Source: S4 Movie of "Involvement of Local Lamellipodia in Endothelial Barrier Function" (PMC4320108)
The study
The authors film cultured human umbilical vein endothelial cells (HUVEC) and compare the behaviour of the cell edge and of actin fibres with measurements of barrier function, before and after agents that weaken or strengthen the barrier. One of these is sphingosine-1-phosphate (S1P), a bioactive lipid known to reduce endothelial permeability.

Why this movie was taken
It tests S1P alone. The cells express GFP-actin (grey; brighter means more labelled actin). Monolayers were grown confluent, but not every cell expresses the label, so dark areas may hold unlabelled cells. Single panel, wide-field fluorescence at 37°C. The printed clock runs from 0 to 40 min over 81 frames, about 30 s apart. 2 µM S1P is added during the movie and not washed out; a printed label marks the addition, whose exact time is not stated in the caption. No scale bar is given.

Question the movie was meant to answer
Does adding S1P change the protrusion and withdrawal of the cell edges or the actin structures, and if so when, where, and similarly in all cells?

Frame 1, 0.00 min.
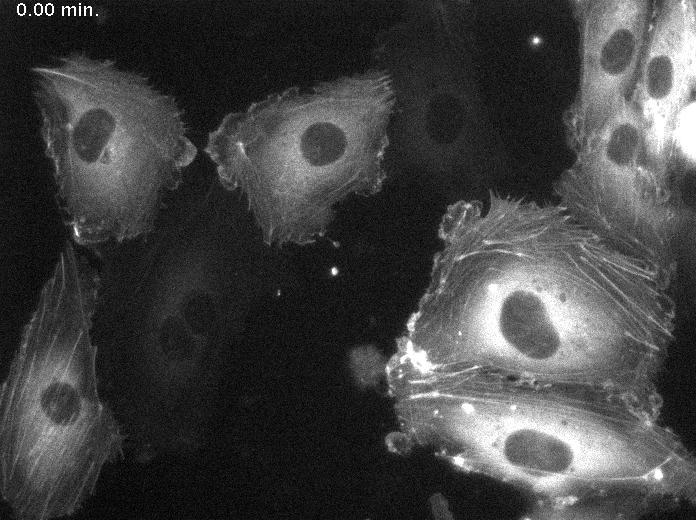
These endothelial cells form the lining that keeps plasma inside vessels, and their barrier depends on how actin is used at the edge and across the cell. At the periphery, branched actin, typically assembled through Rac1 and Arp2/3, pushes out thin lamellipodia that overlap neighbours and can close small gaps. Across the cell body, RhoA-driven myosin II tensions bundled stress fibres that pull on adhesions and junctions. The two are not simply opposed: S1P is usually described as acting through S1P1 and Rac1 (PMC3954688), but in HUVEC it also strongly activates RhoA near cell borders, and its early barrier effect survives Rac1 inhibition (PMC4871357). The experiment asks what edges and fibres do when both arms may be engaged.

No S1P label has appeared, so this is the baseline, and both structures are already present. The two large neighbouring cells carry long, straight stress fibres and curved bundles around the nucleus, while scalloped, actin-rich folds along their free-looking margins and at the end of their shared border suggest ruffling. The upper-left cells have finer fibres with spiky or folded edges, and the lower-left cell is dominated by parallel fibres, so the starting states differ. Nuclei exclude most GFP-actin; the bright cytoplasm around them probably reflects cell thickness and unpolymerised actin. Faint cells with visible nuclei show that dark regions are not necessarily gaps. One frame cannot tell whether an edge is advancing or withdrawing.

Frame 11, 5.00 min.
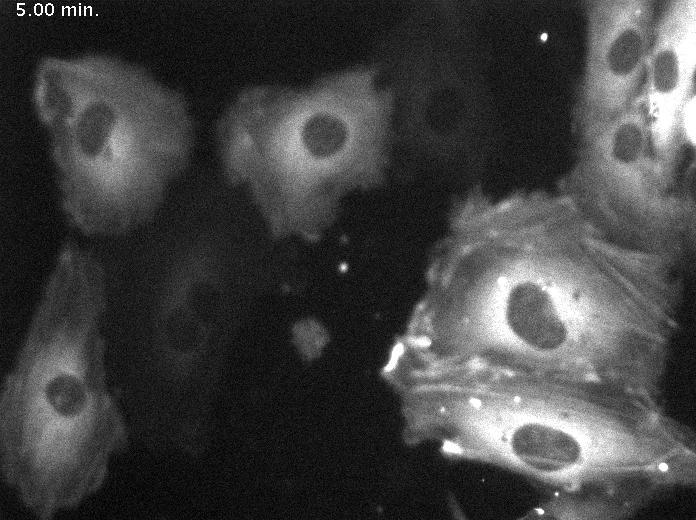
Before any S1P label appears, the cells are already cycling their edges between protrusion and withdrawal, so later ruffling cannot automatically be credited to the lipid. The rounded lobe on the upper-left cell, facing its neighbour, brightens at its rim around 1 min and has shrunk by 2.5 min. Along the border of the two large cells, sparse actin patches become a nearly continuous chain of folds between about 1.5 and 4 min, then fade. This is probably local, Arp2/3-driven lamellipodial activity that helps neighbours overlap, although receptor or Rac1 activity is not visible here. At the end of that border, the ruffle is a compact bright streak by 5 min, consistent with a lamellipodium folding upward as it withdraws.

The stress fibres seem to vanish from about 3.5 min, but probably have not disassembled: focus has risen from the basal surface, blurring fibres in every cell together while nuclear outlines stay fairly clear. Fine edge detail is therefore unreliable now.

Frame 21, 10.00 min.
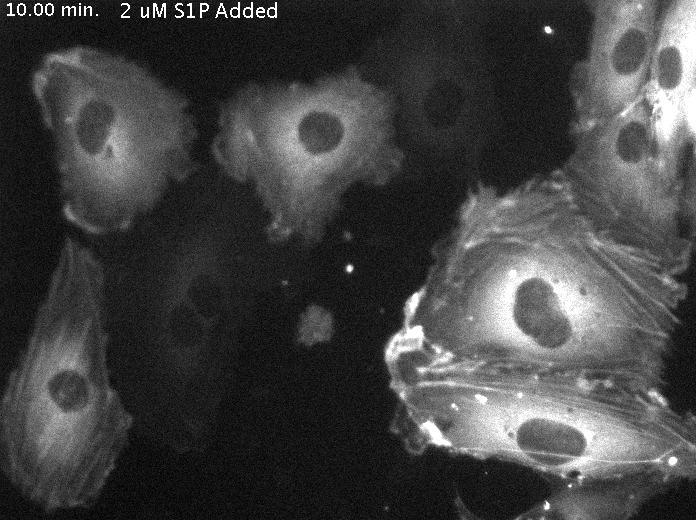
The cells step up protrusion at several free edges before S1P is added: the label is still absent at 9.5 min and first appears at 10 min, so everything described here belongs to the baseline or to the moment of addition. At the free end of the shared border, the folded streak becomes a clump by 6 min. By 7.5 min it has opened into an actin-rich rim around a thin, dim sheet, probably a lamellipodium spreading anew, and by 10 min its upper part has thickened into folds extending along the upper cell's margin. The lower cell's corner pushes out a small rounded lobe from 6 min. Along the border, a bright patch fades after 6.5 min.

The far-left cell's lower margin brightens gradually from about 7.5 min into a crescent by 10 min. Yet neither upper-left cell gains more than a few per cent in area between 5 and 10 min, so protrusion and withdrawal still nearly cancel: this is edge cycling rather than spreading.

Stress fibres sharpen again in several cells as focus returns, supporting the view that they had not disassembled. Edges look crisper for the same reason, so they cannot be used to judge an immediate S1P effect.

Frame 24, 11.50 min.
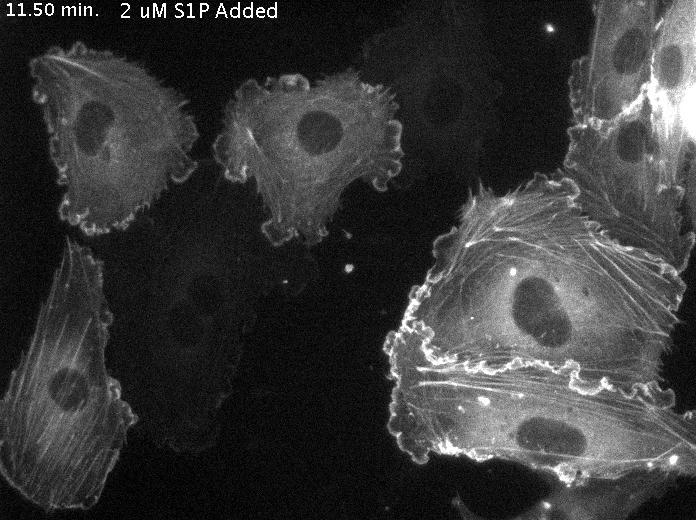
Within about a minute of S1P addition, the cells switch together to protrusion around much of their periphery, the first change coordinated enough to suggest a shared response to the lipid. A loose fragment lying between the cells is swept away between 10 and 10.5 min, which dates the disturbance of the medium, and ruffles are already widespread at 11 min. By then the scattered actin patches along the border of the two large cells have joined into a nearly continuous ruffle, sharper and more scalloped at 11.5 min. The upper large cell spreads thin lobes beyond its free margin, and both upper-left cells gain actin-rimmed lobes on several sides and about 5–10% in area. The parallel-fibred cell expands at least as much, through lobes mainly along one side, and even the faint cell forms rimmed lobes at its flank and lower end.

This speed fits receptor signalling to actin. Rac1–Arp2/3 branching is the usual explanation, but in HUVEC S1P also activates RhoA at cell borders and phosphorylates myosin light chain within 1 min (PMC4871357); none of this is imaged. A small actin curl also appears over the upper large cell's nucleus at 11.5 min. Returning basal focus exaggerates crispness and some of the measured spreading, but not the new lobes. Stress fibres persist, so protrusion rises without obvious loss of contractile bundles.

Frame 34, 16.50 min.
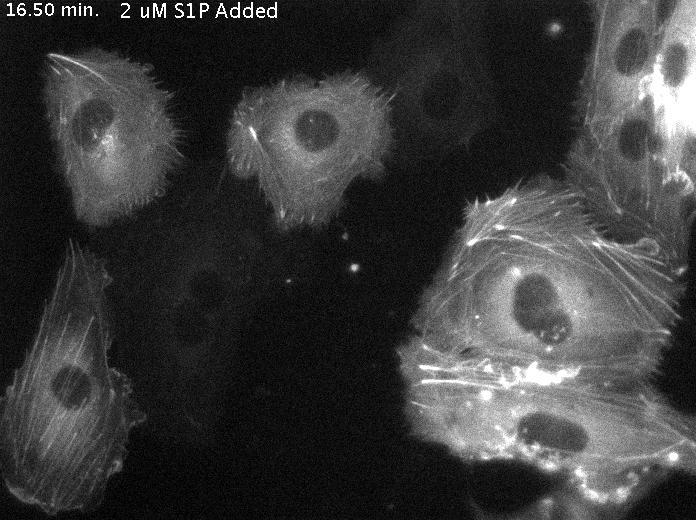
The cells end their shared protrusive burst within a few minutes and then shrink past their starting size, so the early response to S1P is transient and turns into withdrawal. Ruffles persist at 12.5 min, break up first on the two upper-left cells by 13 min, and are gone from most free margins by 14–15 min. By 16.5 min both upper-left cells cover about a tenth less area than at 10 min, with spiky or smooth edges that probably leave retraction fibres. The parallel-fibred cell is the exception: its lobes stay near their peak until about 15 min and it keeps most of its gained area.

Along the shared border, the continuous ruffle fragments by 14 min and gathers into a compact, actin-rich mass by 16.5 min, as if folds collapse backward over the cells. Actin curls and specks spread over or within the outlines of at least four nuclei from about 12 min, where none were visible in the sharp early frames. They could be dorsal folds, or perinuclear or nuclear actin assembled after a receptor-driven calcium rise, as reported for other agonists and cell types (PMC5140269, PMC6872576).

Stress fibres persist, and some peripheral bundles brighten at their ends. In HUVEC, 2 µM S1P is known to cause rapid spreading and then contraction, with RhoA activity outlasting Rac1 (PMC4871357), so rising myosin pull is a likely cause, though fading protrusion would look similar. Ruffles disappeared while fibres were still sharp, so focus does not explain the loss.

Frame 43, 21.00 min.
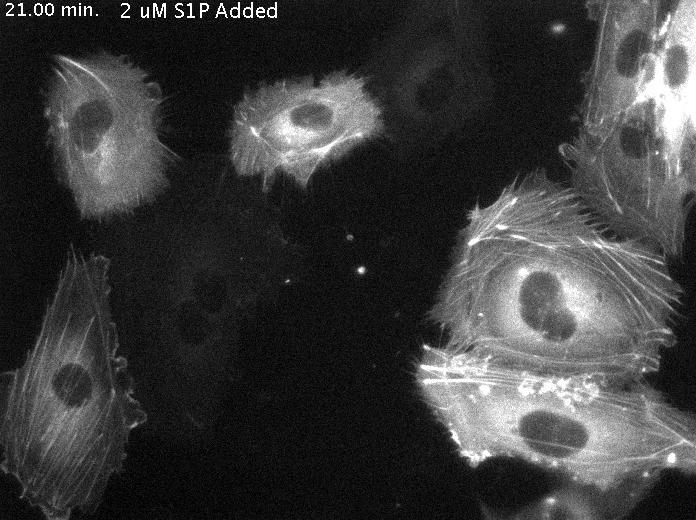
The cells now favour withdrawal, most dramatically in the upper-middle cell, whose lower half contracts about 10 min after S1P was added. Its lower margin narrows by 19 min, a taut actin bundle forms along it at 19.5 min, and the edge snaps inward by 20 min, leaving a concave arc and short points that are probably remaining attachments. The cell loses about a fifth of its area in one minute while its total GFP-actin signal stays within about 1%, so the brighter cytoplasm reflects a thicker body, not more actin; the nucleus flattens too. This sequence suggests myosin II tension overcoming adhesion, and in HUVEC myosin light chain phosphorylation peaks about 10 min after S1P (PMC4871357).

The collapse stands out against a wider contraction rather than occurring alone. The far-left cell loses another tenth of its area, and the two large cells retract slowly, becoming spikier, with a notch opening where their shared border meets the free margin. An unlabelled cell could still occupy it. The border's actin mass breaks into small clusters while new folds form nearer the notch.

Protrusion is not abolished: the parallel-fibred cell keeps its side lobes and its area as its lower rim turns ragged, and small lobes reappear on the far-left and upper-right cells by 21 min.

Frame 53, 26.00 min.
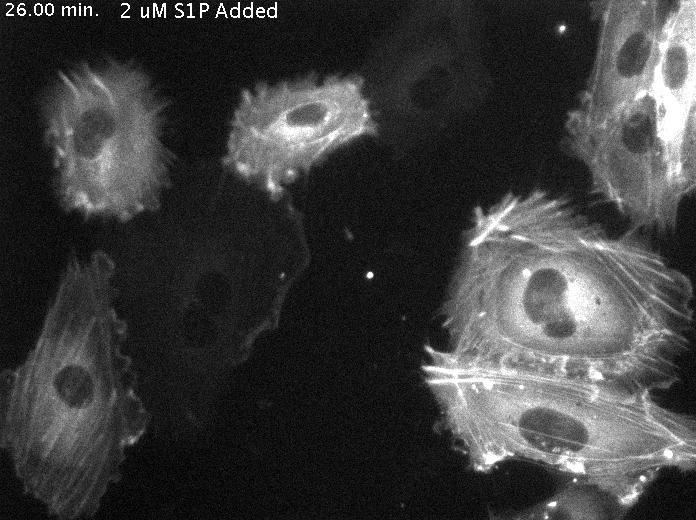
The upper-right cell abruptly tears away from the upper large cell, opening a gap between two cells that had been in contact or closely apposed. Until 25 min their margins meet through a row of short spikes; by 25.5 min the upper-right cell's edge has recoiled by nearly a nuclear diameter, and only a few thin tethers span the space at 26 min. Such speed suggests stored tension released as adhesions fail, as in the upper-middle cell's collapse. The space could still contain an unlabelled cell.

Elsewhere the cells return to local protrusion without a second synchronous burst. The faint, weakly labelled cell sends an actin-rich ruffle outward from about 21 min; it passes the old flank around 25 min and becomes a continuous rim by 26 min. Most of this advance enters space that was already empty. The part of its edge nearest the collapsed upper-middle cell drew back slightly until about 25 min, so release by that neighbour is possible but not the simplest reading.

The upper large cell pushes a broad lobe from its corner near the shared border, then leaves folds closer to its body. Along the border, actin clusters shift and shrink while a thin, curved sheet briefly extends over the lower cell, consistent with renewed overlap. The lower cell ruffles its outer corner, and both upper-left cells form actin-rich lobes at their lower margins. Thick bundles persist in the large cells, so both activities coexist, and attributing this phase to S1P remains uncertain.

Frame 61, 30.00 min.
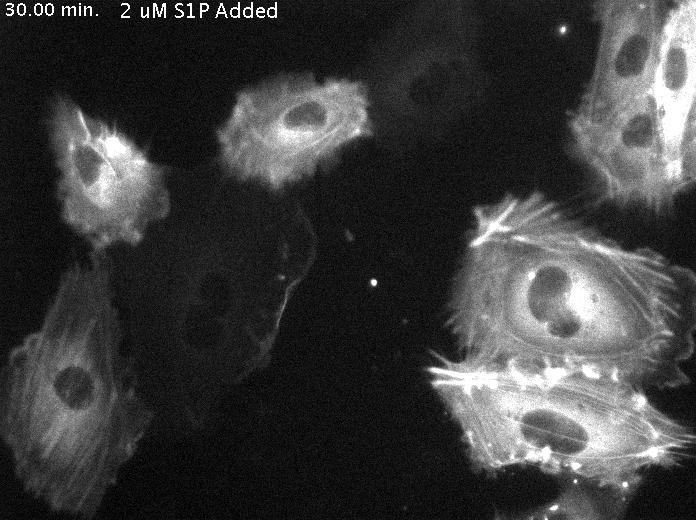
The far-left cell advances at one end, then abruptly loses its hold at the other, a front-and-rear pattern resembling a migration step. Actin-rich lobes at its lower margin merge into a broad lamellipodium by 28.5 min, pushing toward the parallel-fibred cell while the upper margin trails. Between 29.5 and 30 min its upper flank snaps inward, leaving a pointed upper corner, a narrowed nucleus and a brighter, thicker body. About a fifth of its area goes in 30 s with almost no change in total GFP-actin signal. Such speed suggests recoil of stored actomyosin tension as adhesions fail, possibly aided by the pull of the advancing front. It follows the upper-middle cell's collapse and the upper-right cell's detachment at intervals of about 5 min. Repeated failures after a shared contraction make delayed S1P-related contractility more plausible, but the staggered timing still allows spontaneous events.

The tethers across the gap between the upper large and upper-right cells are gone by 28 min. Other cells favour protrusion: the upper-middle cell respreads slightly, rounding out its lower edge but regaining under a tenth of its area, and the faint cell's rim keeps moving outward. Folds along the large cells' shared border enlarge from 27.5 min into a bright chain, while the upper cell extends a thin sheet from its outer side. Stress fibres persist there.

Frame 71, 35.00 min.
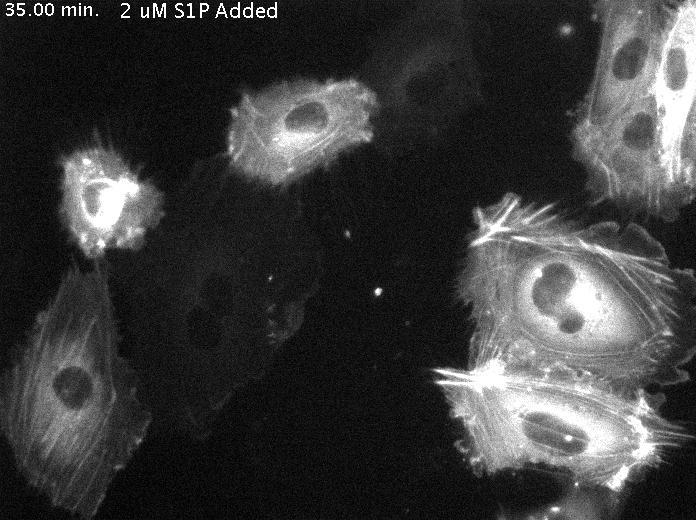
The far-left cell keeps contracting, but now slowly: after the fast recoil, its pointed upper tail shortens gradually and is nearly gone by 35 min, leaving fine spikes that are probably retraction fibres. Its lower lamellipodium breaks into actin-rich clumps and gains little ground, so general contraction now fits better than the migration step I suggested. A bright ring is visible around its nucleus from about 30.5–31 min and brightens as the cell shrinks. Because the surrounding cytoplasm brightens in proportion, thickening explains most of this, but the ring's sharp outline suggests bundled actin as well.

The faint cell's front falters and then recovers. Its continuous rim breaks up around 31 min, with actin folds left inside the edge, but a smooth rim re-forms at 32–34 min and the flank moves out by roughly another half nuclear diameter by 35 min. The folds seen inside at 34–35 min are probably ruffles moving rearward behind an edge that is still spreading, not a stalled lamellipodium.

The upper large cell spreads a broad, scalloped lamellipodium into the gap left by the upper-right cell, crossing nearly half of it by 35 min while keeping its stress fibres. This is the gap-closing behaviour proposed for lamellipodia. Border folds curl over this cell until 34 min, then thin out. Neighbours under the same S1P are thus doing opposite things, which argues against a uniform late response.

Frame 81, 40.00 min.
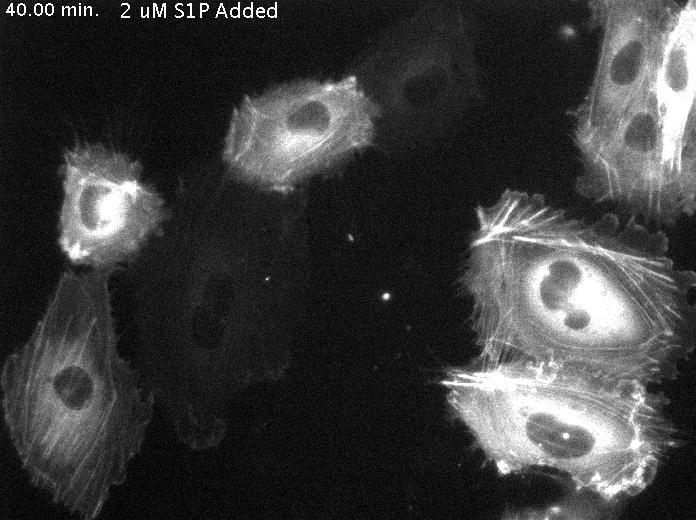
The cells end the movie with protrusion and withdrawal still mixed, even within one cell. The lower large cell spreads lobes past the bright actin band at its outer corner, forming a scalloped rim by 40 min. Its opposite corner extends a small lobe around 36–37.5 min, then loses it, and the lower margin there draws inward. At the notch end of the shared border, the actin mass thins into straight strands running between the two cells, probably bundles or tethers under tension. Further along, folds disperse and a new clump forms, so border remodelling continues. The upper large cell's lamellipodium still occupies the gap toward the upper-right cells, which has narrowed but not visibly closed.

The faint cell splits its behaviour: the upper part of its flank draws back and straightens, while the lower flank keeps advancing until about 38 min and a small curled lobe pushes from its lower end. The far-left cell stops contracting at about 35.5 min and respreads by roughly a tenth by 40 min. Its perinuclear ring dims only as much as the surrounding cytoplasm, so it outlasts the contraction.

Stress fibres persist in the large and parallel-fibred cells. Overall, the near-synchronous burst at 11–12 min, followed by withdrawal in most labelled cells from about 13 min, remains the best candidate S1P effect; the later, unsynchronised changes cannot be separated from spontaneous behaviour, and barrier function is not measured here.

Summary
Endothelial cells balance actin-driven lamellipodia, which spread edges and overlap neighbours, against myosin II-tensioned stress fibres, which pull inward. This mechanism comes from other work, where S1P activates both Rac1 and RhoA in HUVEC (PMC4871357); the movie shows only GFP-actin. From 0 to 9.5 min the cells already cycled their edges with little net spreading. The S1P label first appears at 10 min. By 11–11.5 min all clearly visible labelled cells, including the parallel-fibred and faint ones, ruffled around part or much of their periphery; by 14–15 min most free edges had lost these ruffles. Actin specks appeared over several nuclei from 11.5–12 min. Withdrawal followed: the upper-left cells were about a tenth smaller at 16.5 min than at 10 min and kept shrinking, and three abrupt retractions came at 19.5–20 min (upper-middle cell), 25–25.5 min (upper-right cell) and 29.5–30 min (far-left cell). Local protrusion returned from 21 min, including an advancing rim on the faint cell and a broad lamellipodium by which the upper large cell partly re-covered the new gap by 35–40 min. Stress fibres persisted in the large and parallel-fibred cells, with repeated actin folding along the large cells' shared border.

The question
The movie largely answers for timing. S1P probably triggers a brief protrusive burst within about a minute, strongest at 11–12 min and mostly over by 14–15 min, followed in most labelled cells by contraction below the starting size. This matches the rapid spreading and later contraction reported for 2 µM S1P (PMC4871357). Companion recordings weaken the idea that adding fluid alone causes the burst: S1P after thrombin produced one, whereas adding thrombin itself or (+)blebbistatin did not. The response is widespread but unequal: the parallel-fibred cell protrudes as strongly but keeps its lobes and area longer. Ruffling before 10 min and changing focus make the size of the burst uncertain. Stress fibres show no general loss; some peripheral bundles sharpen, and border actin gathers into clusters (16.5–30 min). The three abrupt retractions and the opposing edges at 35–40 min are unsynchronised, so they may be delayed S1P effects or spontaneous. A matched vehicle control and edge kymographs from many cells are needed.

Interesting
1. The upper large cell's nucleus, slightly indented at 0 min, becomes deeply constricted by 21 min and looks like a large and a small lobe at 40 min. Perinuclear actin tension might squeeze it. I am confident of the shape change, but not of its cause; an overlying vacuole or overlapping nuclei could mimic it. DNA and lamin labels, with myosin inhibition, would test this.

2. The faint cell's flank advances by about one and a half nuclear diameters between about 25 and 38 min, through cycles in which its rim breaks up and re-forms. It moves mainly into space that was already empty, so its neighbour's collapse at 20 min need not have released it; recovery from the contraction is an alternative. Confidence in the advance is high, in its trigger low. Laser-detaching a neighbour, with a membrane label and Rac1 and RhoA sensors, would test it.

3. The upper-right cell tears away from the upper large cell within 30 s at 25–25.5 min, and the upper large cell then spreads a lamellipodium across much of the gap. Contraction may locally outweigh S1P's barrier-strengthening action, with protrusion acting as repair. The separation is clear, but unlabelled cells may fill it. VE-cadherin and membrane labels, plus S1P receptor and ROCK inhibitors, would test this.

